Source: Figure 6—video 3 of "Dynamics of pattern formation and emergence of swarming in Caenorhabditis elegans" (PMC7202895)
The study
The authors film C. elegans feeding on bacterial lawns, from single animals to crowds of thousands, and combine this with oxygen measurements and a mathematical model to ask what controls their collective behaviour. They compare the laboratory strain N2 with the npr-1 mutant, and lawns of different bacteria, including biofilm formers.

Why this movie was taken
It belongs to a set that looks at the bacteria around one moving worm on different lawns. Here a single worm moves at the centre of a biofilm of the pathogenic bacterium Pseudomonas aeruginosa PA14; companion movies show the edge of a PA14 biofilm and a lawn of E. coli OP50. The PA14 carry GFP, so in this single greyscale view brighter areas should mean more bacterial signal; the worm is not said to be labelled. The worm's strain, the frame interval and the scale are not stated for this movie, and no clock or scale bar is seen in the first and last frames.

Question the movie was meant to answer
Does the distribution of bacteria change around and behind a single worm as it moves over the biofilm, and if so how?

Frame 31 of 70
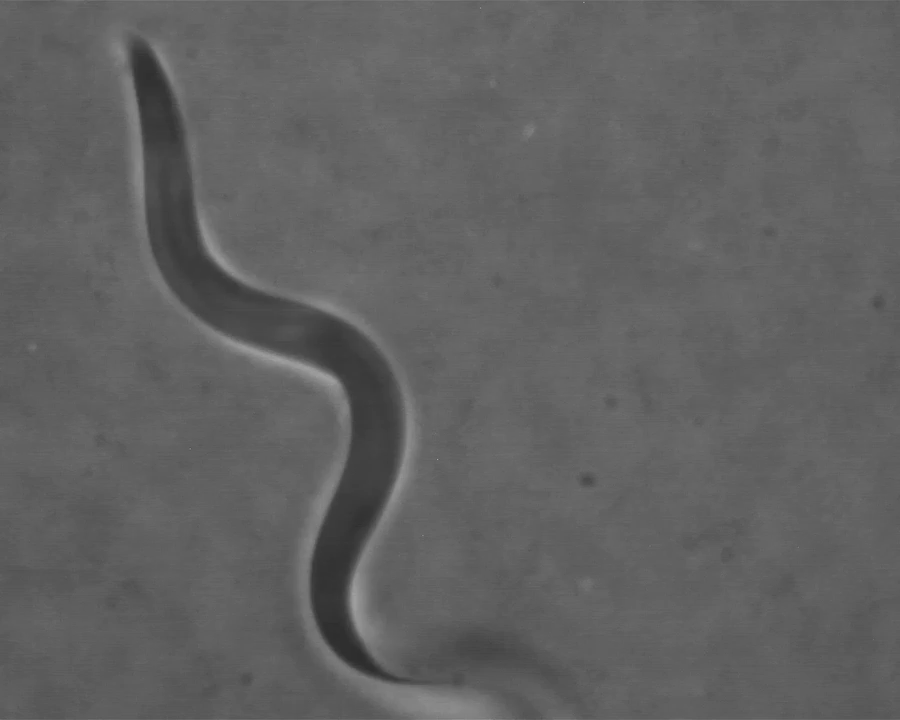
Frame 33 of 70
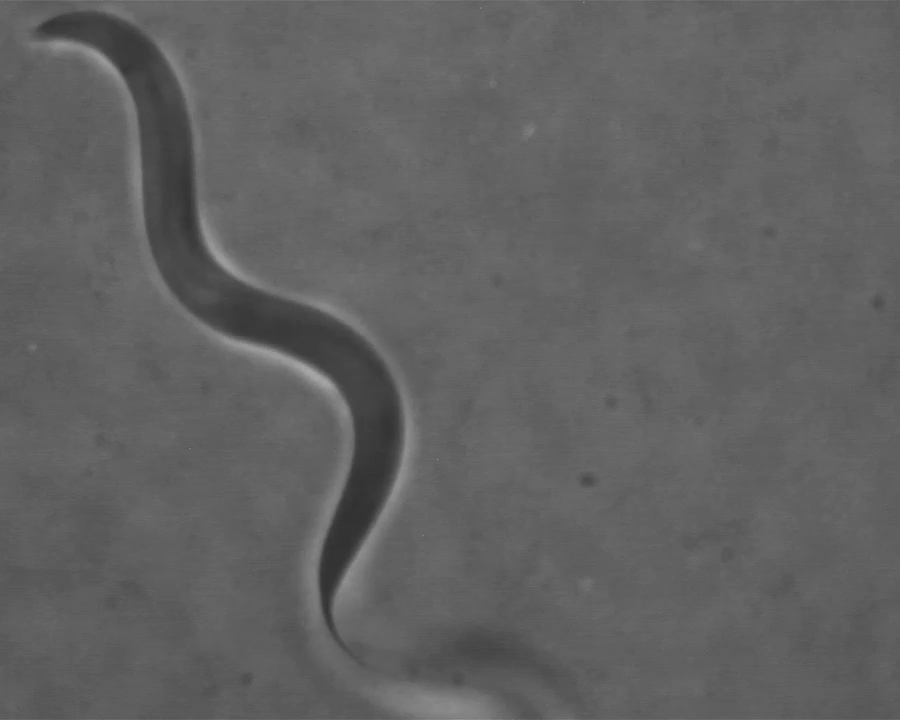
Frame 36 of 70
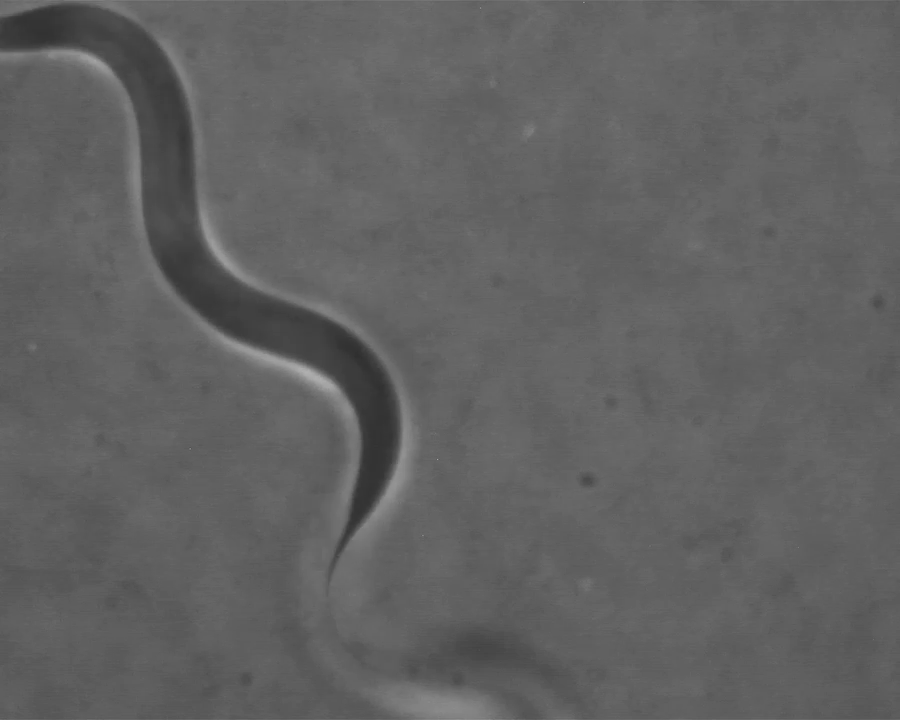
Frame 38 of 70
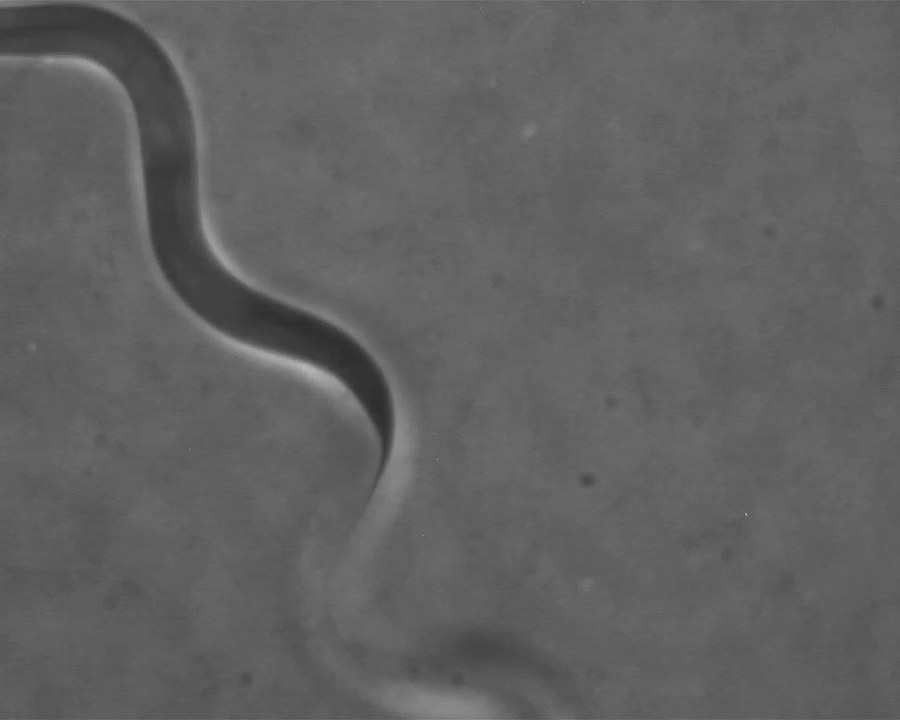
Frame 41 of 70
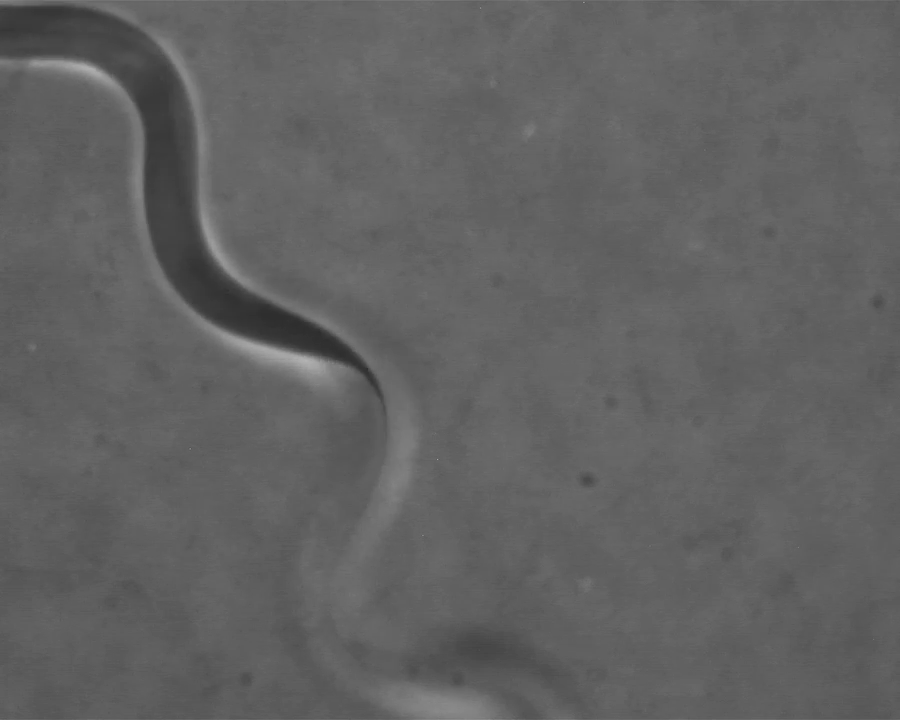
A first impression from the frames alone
The bright band switches flank past bend apices so that it keeps facing away from the worm's heading. The frames show brighter film on the rear-facing flank and darker film on the forward-facing flank at successive limbs. The pairing swaps between inner and outer side of the curve as curvature changes. Symmetric ploughing would brighten both flanks, and sweeping by bends would always brighten the inside. Crawling worms are known to gain thrust by pushing limbs obliquely backward, so the film may record the direction of that push. Inference: the matrix and PA14 are shifted backward limb by limb. Relief seen under one-sided illumination remains a rival, because this worm keeps one overall heading.

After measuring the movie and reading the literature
Worm tracks show which way the body pushed
In three short movies of single worms crossing bacterial films, nearly every stretch of track was brighter on the side facing away from the worm's direction of travel, and in the main movie the body slid toward that side as it passed, much as snakes leave sand piles behind their bends.

A crawling worm gains thrust by pressing oblique stretches of its body backward. If the ground yields, the body slips and should leave a mark. The reader proposed that a PA14 film keeps such a mark.

What could not be tested comes first. No plate was rotated, no beads were present, and height was not measured. Where film texture could be followed, 55 px or more from the centreline, it did not move. That the film is carried backward is therefore inferred, and could apply only close to the track.

The pattern itself is real. On 5 of 5 limbs of this one track the rear-facing flank is brighter. Asymmetry follows facing away from the heading (r=0.82) and not the inside of the bend (r=0.00), and is 25 times that on undisturbed film. It does not fade before the movie ends.

This movie alone cannot separate heading from light on one side; a fixed direction fits slightly better. The late edge clip separates them poorly too. OP50 does separate them: the worm travels nearly the other way, the bright direction nearly reverses, and the main movie's direction predicts the wrong side for 71% of points. This assumes that camera and lamp stayed put, which the Methods do not state. Counting limbs by net heading, 5/5 agree in the main movie, 4/4 on OP50, and 3/4 and 2/3 in two edge segments: 14/16. By local heading it is 16/17. The limb failing both ways lies where the worm had earlier reversed.

The body gives a second line of evidence. On 5/5 limbs of the main worm it shifts rearward while crossing, by 3-13 px over the full passage and 2-6 px without head and tail, on a 44 px body. The shift follows the asymmetry (r=0.88 and 0.70). In OP50 a dark strip opens ahead of limbs during passage, but slip there could not be measured reliably. I infer that side-slip leaves a thinned strip ahead and raised or packed film behind; head steering may add to it. Bright may mean more bacteria, surface relief or liquid.

The source paper reports a trench without concentration of bacteria, and no flank pattern. Its figures 5, 6 and 6 supplement 1 show no single-worm track. The principle is known: low-slip snakes on sand leave piles on posterior-facing sides. What remains new is a worm doing so in a bacterial film, with flank and slip measured together. Nine title-and-abstract searches found no such report. It is a new case of a known kind, from one worm at the biofilm centre.

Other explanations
(1) Relief under light fixed to the microscope, about 0.15. For: it fits the main movie as well or better (r 0.91), and the late edge clip equally (r 0.84, sign 85% at 52 deg, against 0.83 and 63% for heading before the lawn gradient was removed), because both headings have a leftward part. Against: in OP50 the main direction gives r=-0.64 and 29% sign agreement. So rejection rests on one movie, on another lawn, and assumes unchanged camera and lamp. (2) Sweeping to the inside of bends: r=0.00, rejected. (3) Symmetric ploughing alone: rejected, one-sided on 5/5 limbs. A thin two-sided halo lines the live body. (4) Head steering lays the asymmetry, about 0.1 as main cause: bright film gathers beside the head at frame 18 and full-passage shift exceeds mid-passage shift, so it may contribute; mid-passage slip has the same sign on 5/5 limbs. (5) Drift, repeated frames or codec: an early jump and a repeat every fifth frame, but off-track asymmetry is 25 times smaller. (6) Liquid or slime filling the final track: visible as a bright whole track in OP50; not excluded and compatible with slip.

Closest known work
PMC7314545 (opened) is nearest: undulating snakes on sand; low-slip animals leave piles at the posterior-facing sides of the body, and yielding material gives thrust. Same: lasting, rear-facing material limb by limb. New here: a nematode on bacterial film, with flank brightness matched to measured body slip. PMC4277086 (opened): crawling C. elegans thrust depends on segment angle, with drag plus plastic deformation on agar; the passages read map no track. PMC11057871 (opened): C. elegans model with perpendicular/parallel friction ratio 40 on agar; no film record in the passages read. PMC7202895 (source, opened): trench only. PMC3391229 (not opened, abstract opening): trails described by curvature.

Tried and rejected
Texture matching beside the track: 0 px median at 55 px or more; at 45 px too few good matches; an added 5 px shift was recovered. First attempt spoiled by the frame 2-3 jump. First OP50 centreline failed, replaced by a hand-seeded one. OP50 body slip (r=0.65) is not relied on: the dark strip was sometimes taken for the body, so slip is unconfirmed outside the main movie. Rear-facing signs that went against: one late-edge limb by net heading (-1.7 grey levels) and one early-edge limb by either heading. Bright and dark sums (182,570 and -181,780) are not a mass balance, because background darkening changes them.

